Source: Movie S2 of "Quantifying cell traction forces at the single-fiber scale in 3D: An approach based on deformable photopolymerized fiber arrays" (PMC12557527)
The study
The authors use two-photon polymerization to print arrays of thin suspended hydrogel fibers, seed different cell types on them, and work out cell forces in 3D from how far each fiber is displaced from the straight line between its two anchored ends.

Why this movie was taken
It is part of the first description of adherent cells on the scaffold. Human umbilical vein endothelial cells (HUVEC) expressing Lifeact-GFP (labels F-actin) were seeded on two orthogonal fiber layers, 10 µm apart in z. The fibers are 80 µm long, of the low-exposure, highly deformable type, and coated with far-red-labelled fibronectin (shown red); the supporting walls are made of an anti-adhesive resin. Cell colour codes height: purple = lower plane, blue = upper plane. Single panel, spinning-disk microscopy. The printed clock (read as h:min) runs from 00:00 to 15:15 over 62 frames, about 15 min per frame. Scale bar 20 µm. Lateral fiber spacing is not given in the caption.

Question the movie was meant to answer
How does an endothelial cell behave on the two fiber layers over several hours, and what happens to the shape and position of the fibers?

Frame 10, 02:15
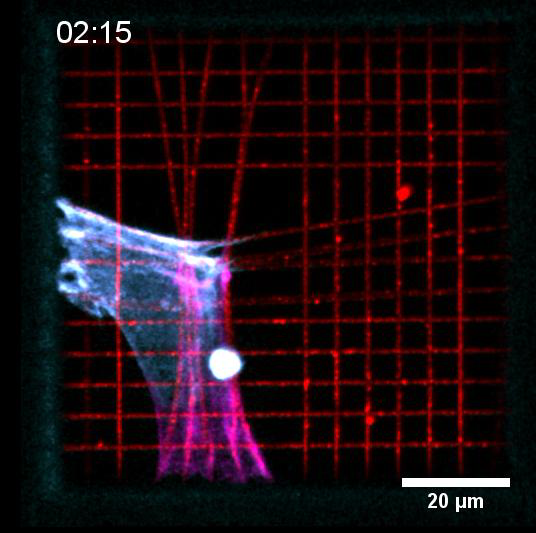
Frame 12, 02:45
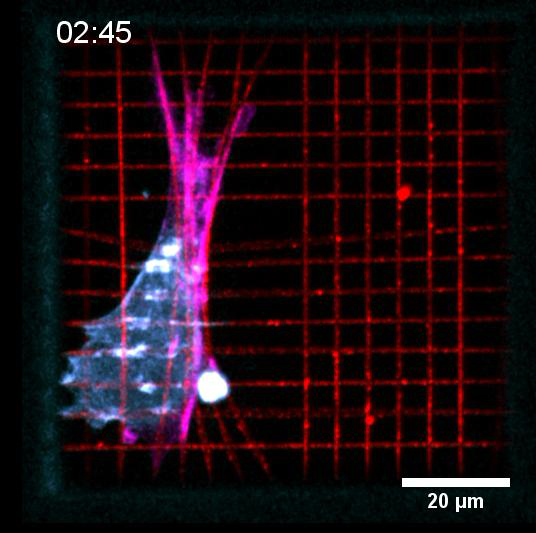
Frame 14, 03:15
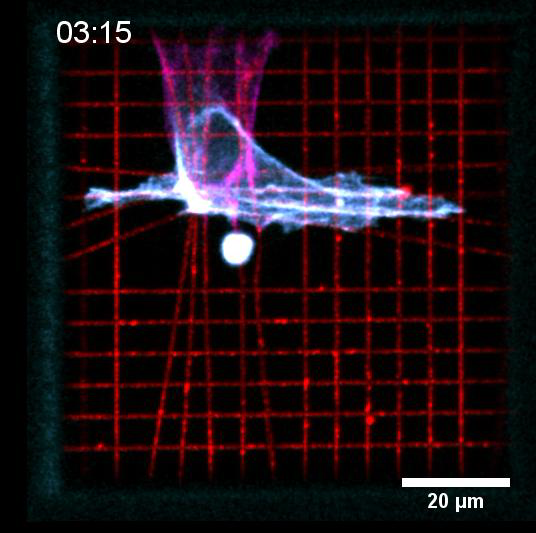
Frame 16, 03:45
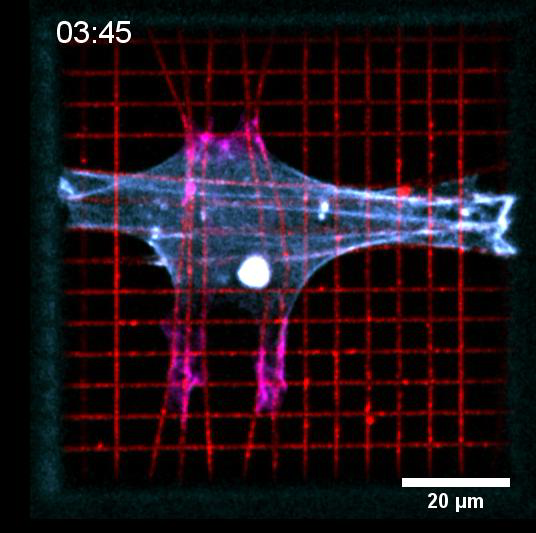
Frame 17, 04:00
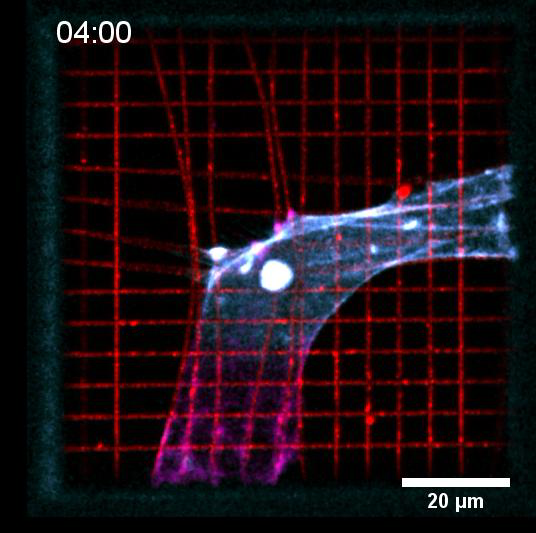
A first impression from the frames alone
End-to-end see-saw on the lower fibers slows about twofold after the upper layer is abandoned. Seen: the lower-layer body is concentrated alternately at one end wall (about 02:15, 04:00-04:30, 06:15-07:15, 10:45, 14:15) and the other (about 03:00, 05:15, 08:15-08:30, 12:30-13:00). The repeat time is about 2 h while both layers are gripped and about 3.5-4.5 h afterwards. Established: cells on one-dimensional adhesive tracks can show oscillating polarity. Inference: the second layer may speed switching by competing for protrusion material or adding tension that destabilises the held end. Cell ageing, light dose or the longer path across a wide lower sheet could also explain the slowing.

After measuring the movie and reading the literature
A trapped cell's shuttling between walls gradually slows
In one movie of one blood-vessel cell on two crossed layers of soft fibers, the cell shuttles between two facing walls and its one-way trips lengthen from about 1 to about 2 hours, but the lengthening starts before it lets go of the second layer, and the cause was not tested.

The test this claim needs, many cells on one- and two-layer arrays at equal light dose, cannot be run from these files. What follows is one cell with one release.

A single endothelial cell sits in a square frame crossed by two orthogonal layers of soft adhesive fibers whose end walls resist adhesion. The first reader noticed that the part on one set of fibers swings from wall to wall, about every two hours at first and about every four after the cell lets go of the other set.

The swinging is real. Reversals fall at 02:15, 03:15, 04:15, 05:30, 07:00, 08:30, 10:45 and 13:00, unchanged across four thresholds, within a frame when only retained-layer pixels are tracked and in the authors' own segmentation of the same cell, Movie S10. Each swing moves the cell centre 33-42 um.

The slowing is real but was described too sharply. One-way trips in the two-layer phase take 1.0, 1.0, 1.25 and 1.5 h; the trip spanning release takes 1.5 h; later ones take 2.25, 2.25 and 1.5 h. Lengthening therefore begins before release and partly reverses at the end. A trend and a step fit the trip lengths equally well. Crossing time does roughly double at release, which speaks for a step. Including the early spreading trip removes the statistical trend.

The cause is untested, and the proposed one is not supported. Trips lengthen before the layer is lost. Wider spreading, separate lobes that must let go in turn, age and light are all possible. Width alone fails: the held edge was already wide at 05:30. Other cells do not decide: 0 of 3 show the slowing, but none has the right sequence, and Movie S9 is mixed.

The paper mentions that cells move between one- and two-layer gripping and, in S10, plots this cell's force, peaking near 7.25-7.5 h, just before release. I found no trace of position or trip time in the text, Figs. 1 and 4, or the supplement passages read. The layer names look swapped: S10 places the retained fibers on top.

Shuttling between the ends of a short adhesive strip is known (PMC7153896). Left as new is one such cell on suspended fibers whose trips lengthen. The most novel open reading is that the two-layer phase is a loop, with sideways motion leading lengthwise motion by half an hour. It was found after the fact in one cell, and its turn count depends on the chosen centre.

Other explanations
1) First reader's idea, that the second layer speeds switching (about 20%). For: the two longest trips follow release, and crossing time goes from 0.63 to 1.29 h. Against: trips lengthen already in the two-layer phase; the last trip returns to 1.5 h; one release in one cell cannot separate layer loss from time. S9 is mixed and does not decide: no clear see-saw in its single-layer spells at 0-3.5 and 5-6.5 h, large excursions at 3.75-4 h and 7.25-9.25 h that straddle layer changes, and little end-to-end movement during steady two-layer gripping at 11-17 h. 2) Ageing or light dose alone (about 15%). For: near-monotonic lengthening. Against: cell stays spread and motile, final trip shorter. Segmented area holds steady at thresholds 24 and 30 but falls at 38 and 50 because the signal dims, so bleaching or thinning is present. 3) Chance wander of trip time (about 5%): 8 intervals only. 4) The early see-saw is one projection of a looping path (see novel case); this can coexist with any of the above. 5) Segmentation or display artefact: excluded for extrema times only.

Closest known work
Nearest: PMC7153896 (opened in passages), Quasi-periodic migration of single cells on short microlanes. Same: single cells shuttle pole to pole on short adhesive lanes with non-adhesive ends, with periods of hours that rise with lane length and reversals of about 100 min. Differs: MDA-MB-231 on flat printed lanes, no second layer; the passages read do not report slowing in time within a cell. What is left as new: one HUVEC doing this on suspended fibers, with trip time lengthening within the cell. PMC5809563 (opened in passages): glioblastoma on suspended single, parallel and crossed fibers; faster and more persistent in 1D than on crossed fibers, and its model says excess adhesion hinders movement; no end walls, different cell type. Not opened, search abstracts only: PMC11062138 (review of 1D mesenchymal migration), PMC12392504 (limit-cycle hopping), PMC6527183 (endothelial clockwise or rightward bias on rings). PMC12557527 is the source.

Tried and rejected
Clean step at 07:45-08:00: not distinguishable from a gradual trend in trip length, though crossing time leans towards a step. Held-edge width as sole cause: rejected, 51 um at 05:30 precedes the slowest trips. S9 as a counterexample to the first reader: withdrawn, since its large excursions straddle layer changes and its early single-layer spells show no see-saw. First mask lost much of the dim cell after 08:00 and picked up the end wall; replaced in a check, which still includes some bottom-wall pixels late at low threshold without moving the extrema. Automated tracking of S9 and S12 is noisy because bright fibers cut the mask. S1 fibroblast: irregular reversals at 9-14 h, no layer-release sequence. Searches on endothelial reversal, lane width and rotation: no direct match.

